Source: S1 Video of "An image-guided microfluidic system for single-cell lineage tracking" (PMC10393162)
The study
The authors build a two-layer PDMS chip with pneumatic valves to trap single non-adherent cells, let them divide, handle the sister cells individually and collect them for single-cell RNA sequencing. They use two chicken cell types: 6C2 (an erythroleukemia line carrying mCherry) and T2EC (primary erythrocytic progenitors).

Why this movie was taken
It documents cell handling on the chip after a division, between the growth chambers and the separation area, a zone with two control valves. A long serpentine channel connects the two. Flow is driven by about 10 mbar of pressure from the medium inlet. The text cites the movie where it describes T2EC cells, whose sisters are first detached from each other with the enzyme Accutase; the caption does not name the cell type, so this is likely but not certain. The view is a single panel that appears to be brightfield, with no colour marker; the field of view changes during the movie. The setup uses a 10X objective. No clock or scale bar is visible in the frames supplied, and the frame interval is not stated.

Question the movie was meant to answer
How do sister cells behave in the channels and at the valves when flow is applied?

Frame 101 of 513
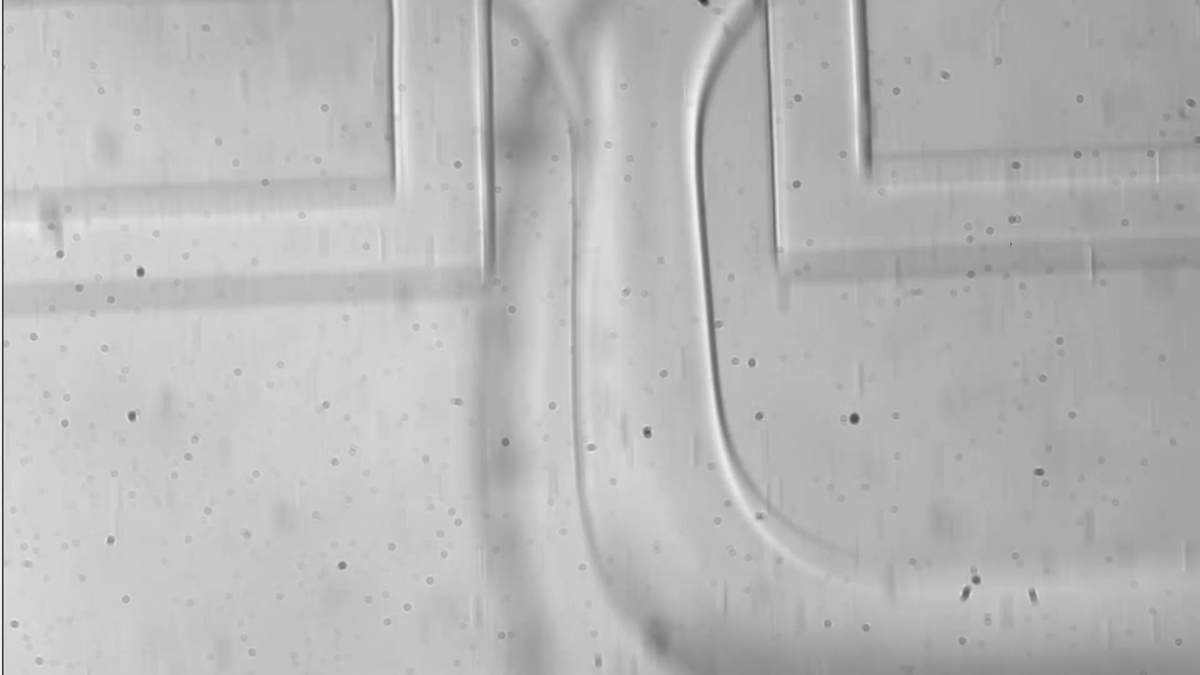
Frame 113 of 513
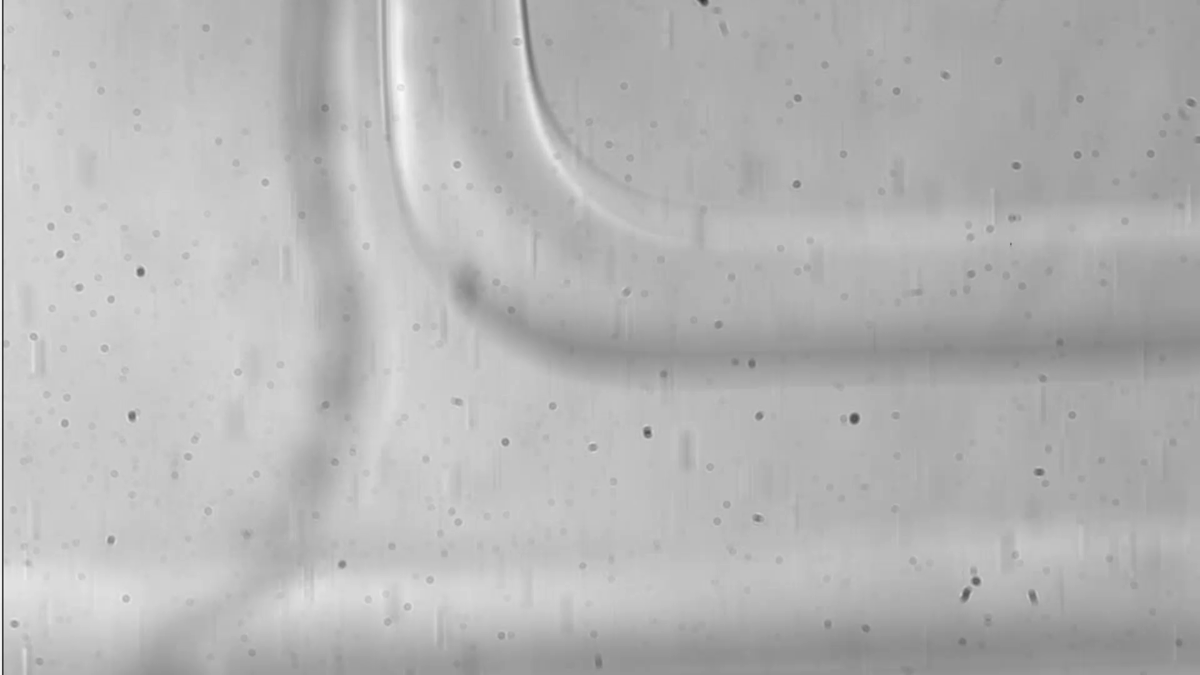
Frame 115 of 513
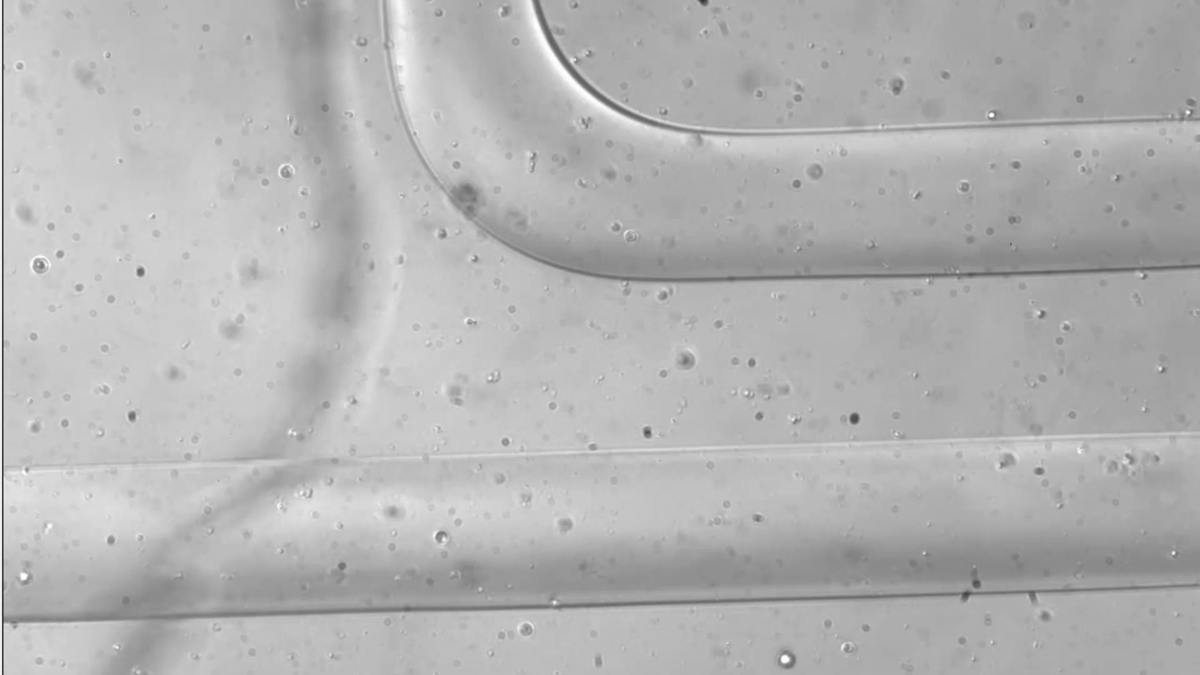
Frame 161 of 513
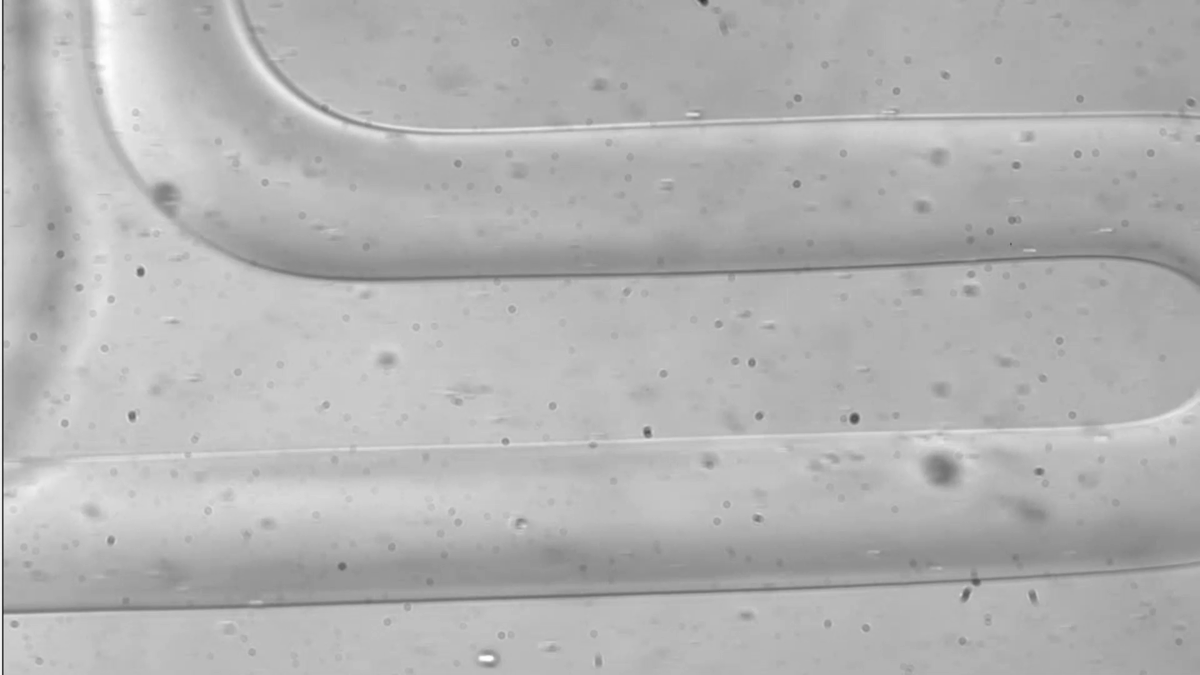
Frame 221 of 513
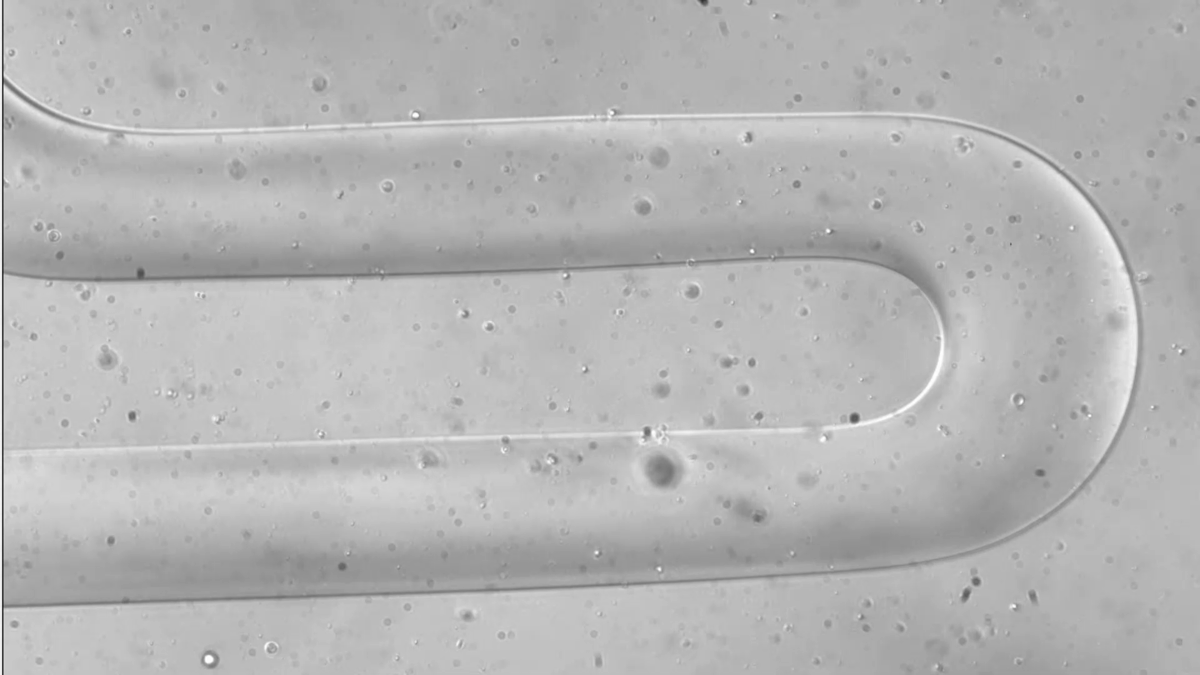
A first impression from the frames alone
Each closing valve may push its cell forward before trapping it. Seen: the first cell clears the left valve at about frame 89 and rests roughly one channel width beyond it by 93. The second passes the stuck dark body in the right arm at about 379 and rests about a channel width further on by 383. That is a channel width in about four frames, whereas the cells need about nine to twelve frames per channel width in the serpentine lanes, and the arms are not clearly narrower than the lanes. Known: a membrane bowing into a channel must displace the liquid beneath it. Inference: the closing membrane ejects a small plug of medium and throws the cell into the arm. The final position would then depend on valve stroke as well as driving flow, and the cell would feel a brief shear pulse just before collection. Uneven or repeated video frames could mimic this.

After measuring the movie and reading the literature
Cells sped up before the valves closed
In both of the two cells filmed, the fast run into the side arm began while the valve was still open, so closing did not start it; whether closing adds a small extra push cannot be told from this film.

The decisive tests for a valve-driven push (time stamps, tracers on both sides, closure without inlet pressure) cannot be run on this movie. What can be tested is whether the fast run begins with closure. It does not, in 2 of 2 cells.

Two sister cells are sent in turn into opposite arms of a T-junction, and a membrane valve is shut behind each. The first reader saw each cross about a channel width in four frames around closure and proposed that the membrane ejects a plug of medium that throws the cell.

The fast travel is real: 121 px for the left cell (frames 89-93) and 156 px for the right (379-383), in arms about 134 px wide, against about 13 px per frame in a lane. The timing does not fit the proposal. Valve contrast and edge brightness are flat until frames 92 and 382, then change within one frame interval. About 58% of each run is made with the valve open. The onset is earlier still: left steps rise from 3-10 to 29-46 px by frames 87-88, right steps from 4-10 to 18-48 by 374-377.

One interval per cell spans closure, and here the evidence is mixed. On the left the 51 px step is the largest raw step, but it follows a repeated frame; over two frames it ranks 5th of 18 and falls 9 px short of a constant-speed extrapolation. On the right the step is 65 px, below an open-valve step of 67 px that also follows a repeated frame. Yet over two frames it is the largest of 13 (108 px, next 84) and lies 36 px beyond the extrapolation, on a cell that was already accelerating. So an extra push is suggested in 1 of 2 closures and is not separable from drift and uneven sampling. The sharp image of the left cell at 91-92 could mean it slowed before its last step, but frame 91 is a codec refresh.

After closure each cell stops, and the left cell keeps its distance from its valve, 175-178 px, to the end.

The cause of the acceleration is untested. Pressure adjustment, the route out of the junction, and uneven sampling are inferences. That a closing membrane moves liquid is established and used in membrane pumps (PMC9124669). The source text and Figs 1-4 as read, and the reviewer response, do not mention or plot a push. Nothing new is established, for these two cells or more widely.

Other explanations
1. Valve ejection explains the whole channel-width run (original claim). For: both cells rest downstream of a closed valve. Against: 58% of each run and the whole onset precede any valve change, 2 of 2. Probability about 0.03.
2. A smaller push inside the one closing interval. For: liquid must be displaced (established principle); right two-frame step largest of 13 and 36 px over extrapolation; left cell sharp at 91-92. Against: left two-frame step only 5th of 18 and 9 px short; right excess (35 px) lies within open-valve excesses (27 and 43 px); the right cell was already accelerating; frame 91 is a whole-frame codec refresh like 391 and 451, which may explain the sharpness. Suggested in 1 of 2. Probability about 0.35.
3. Uneven frame sampling exaggerates speed. For: repeated frames 92 and 378; lane maximum/mean step 2.1. Against: smeared cell images at 85-90 and 376-382 suit real fast motion, though codec smear could give the same. Probability that it contributes about 0.5; compatible with the best explanation.
4. Stage motion or tracking error. Against: shift 0.3 px or less at either closure (could lock onto fixed dust); channel structures stay put in the difference maps. Probability about 0.02.

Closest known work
PMC9124669 (opened, passages): nearest. Normally open PDMS membrane valves whose stroke volume drives a peristaltic pump. Same: a closing membrane displaces liquid. Differs: millimetre-scale valves, no cell tracked beside a valve.
PMC9775143 (opened, passages): pneumatic membrane guiding flow and reducing shear on single cells. Differs: no closing push in the passages read.
PMC8217553 (not opened): valve-based single-cell compartments.
PMC10393162 (source, opened): same movie, no mention.
Left as new: nothing shown. Tracking a cell through a valve closure was not found in the search openings, but this movie does not establish an effect.

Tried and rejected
Early partial closure: none seen on either valve. Upstream recoil: could not be run; no free particle upstream, and difference peaks are the cell or valve and channel edges. Blur as a second clock: cell smeared at 85-90 and 376-382, sharp at 91-92, but 91 is a codec refresh, so inconclusive. Quadratic extrapolation: left 39 px short, right 32 px beyond. Step ranking against open-valve steps: mixed, see observation. A false tracker return at lane frame 142 came from the median background and was discarded. The same tracker detects the known lane motion. My first draft said no closing step exceeded an open-valve step; that holds for single raw steps only on the right, and was withdrawn.

